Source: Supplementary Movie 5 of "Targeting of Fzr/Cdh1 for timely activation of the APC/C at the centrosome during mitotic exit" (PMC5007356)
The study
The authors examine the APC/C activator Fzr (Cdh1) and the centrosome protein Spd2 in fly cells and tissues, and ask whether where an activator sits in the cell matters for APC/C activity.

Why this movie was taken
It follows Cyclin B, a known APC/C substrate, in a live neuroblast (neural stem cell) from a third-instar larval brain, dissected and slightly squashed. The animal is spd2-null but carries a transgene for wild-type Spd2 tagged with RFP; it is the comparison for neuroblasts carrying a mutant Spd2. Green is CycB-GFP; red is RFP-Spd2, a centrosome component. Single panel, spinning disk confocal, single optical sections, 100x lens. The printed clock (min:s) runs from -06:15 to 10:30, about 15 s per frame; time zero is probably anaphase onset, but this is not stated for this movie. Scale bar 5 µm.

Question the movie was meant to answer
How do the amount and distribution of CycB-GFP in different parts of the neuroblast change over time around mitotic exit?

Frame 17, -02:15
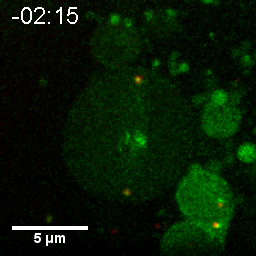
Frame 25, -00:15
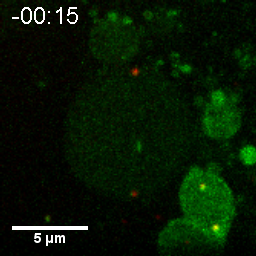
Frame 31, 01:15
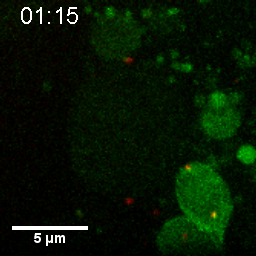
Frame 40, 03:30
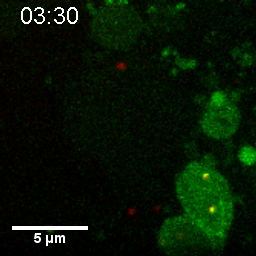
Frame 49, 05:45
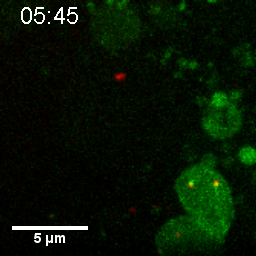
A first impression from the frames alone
Cyclin B is cleared in two phases: localized pools within about 90 s, cytoplasm over many minutes. Frames: mid-spindle and centrosomal CycB-GFP are strong at -01:30 and gone by 00:00, while the cytoplasm has lost only about 15-20% by -00:15 and then fades slowly past 05:45. Spd2 stays at both poles, and the Cyclin B-rich neighbour stays bright, which argues against bleaching. Established: APC/C-Fzy acts before APC/C-Fzr, and in fly embryos Cyclin B loss begins at centrosomes. Inference: spatially separate pools may be served by differently placed or timed APC/C. Spindle and centrosome pools fade in the same minute, unlike the centrosome-first order of embryos. Release from the spindle could mimic local destruction.

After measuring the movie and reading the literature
Cyclin B leaves spindle fast, cytoplasm slowly
As two fly neural stem cells left mitosis, the cell-cycle protein Cyclin B vanished from the spindle and its poles within about two minutes but faded from the rest of the cell over several minutes, as the source paper itself reports and plots.

The cause of the two phases cannot be tested from these movies: that needs degradation blocked, or a Cyclin B that cannot be degraded. What can be tested is the timing, and it holds in 2 of 2 filmed cells.

A neuroblast in metaphase carries Cyclin B as a clump in the middle of the spindle, two polar spots and a diffuse cytoplasmic pool. In the main movie the clump begins to fall near -2:00, is halved at -1.12 min and is gone by 0:00; the poles are halved at -0.79 and -0.90 min and reach the noise floor by +0:15. The cytoplasm has lost only about 15% at -0:15, is halved at +1.20 min and still shows at +5:45. So the local phase lasts about two minutes, a little longer than the reader wrote. A bright neighbour stays steady, and Spd2 remains at the poles after Cyclin B has left. The one other CycB-GFP cell, with mutant Spd2, behaves alike: local pools halved at -0.64 to -0.75 min, cytoplasm at +0.66.

The interpretation is partly supported. Separately timed pools are seen. Local destruction is inferred: cytoplasm does not rise as the clump disappears in either cell, but release would raise it only about 5% by my estimate, so this test is weak. Fzr is an unlikely source of the early phase, since centrosomal Fzr is lowest around anaphase onset (Fig. 2e) and its mislocalization leaves the kinetics comparable by the authors' reading, although the mutant's mean cytoplasmic curve sits lower near anaphase. The authors favour Fzy, whose place at the centrosome does not depend on Spd2.

I first saw the spindle pool lead the poles, the reverse of embryos. It does not repeat: with matched measures the lead is present in the main movie at late stages of loss, but in Movie 6 the three half-times coincide and the poles nominally start first. That is 1 of 2, and I do not keep it as a finding. The reader's remark that both pools fade in the same minute is fair.

None of this is new. The legend of this movie calls the pattern biphasic, and Supplementary Fig. 11b plots it for 8 and 7 cells. The nearest other paper I opened shows early loss from chromosomes, spindle and centrosomes in human cells; fly S2 cells instead keep the centrosomal pool longest. Only a mid-spindle trace is missing from print, and two cells cannot make it a result.

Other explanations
1. Release from spindle and poles into a cytoplasm already being degraded: about 30%. For: one channel cannot separate release from destruction. Against: no rise in cytoplasm in 2 of 2 cells, a weak test.
2. Bleaching: below 2%; main-movie neighbour stable.
3. Focus or drift: below 5%; poles stay RFP-positive, pattern repeats in Movie 6.
4. Spindle pool leads the centrosomes, unlike embryos: 1 of 2 cells. Main movie: yes at the 20% level (mid-spindle -0.75 to -0.63; poles -0.32 to -0.07 and -0.25 to -0.04, 95% resampling ranges), but at 50% the ranges overlap for the upper pole and touch for the lower. Movie 6: no; 50% times -0.64, -0.65, -0.75, ranges fully overlapping, and both poles nominally begin to fall before the spindle (80% times -1.45 and -1.05 against -0.90). The claim does not repeat.

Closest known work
PMC5007356 (source, opened): same observation, cell type and movie. Nothing in the two-phase finding is left as new.
PMC11445581 (opened in passages): human RPE-1 cells lose Cyclin B1 first from chromosomes, spindle and centrosomes, then cytoplasm; offers a chromatin-based mechanism; summarizes Huang & Raff 1999 as centrosome first, then spindle and chromosomes, in Drosophila.
PMC6706241 (opened in passages): S2 cells keep the centrosomal pool longest and lose cytoplasm abruptly at anaphase onset; differs from these neuroblasts.
The original embryo papers could not be opened.
Left as new: at most a mid-spindle trace for two cells.

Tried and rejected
Spindle-before-centrosome order: present in my first measure in the main movie and apparently in one pole of Movie 6; rejected as a finding after the matched re-measurement, where Movie 6 shows no lead.
My first Movie 6 lower-pole trace used too small a search radius, because red and green peaks differ by up to about 10 px in frame 7; replaced.
The noise floor of a check came from a different smoothing than the pole values of; replaced by a matched floor. Movie 6 uses a 12-px search, so its floor, 22 in cytoplasm, differs.
Movie 6 mid-spindle excess after +0:30 in a check is invalid, as reference patches leave the cell. Its neighbour's signal rises, for reasons not tested, so it shows no bleaching but is not a steady reference.
Lower-pole tracking slipped in frames 5-8 of a check and was not used.

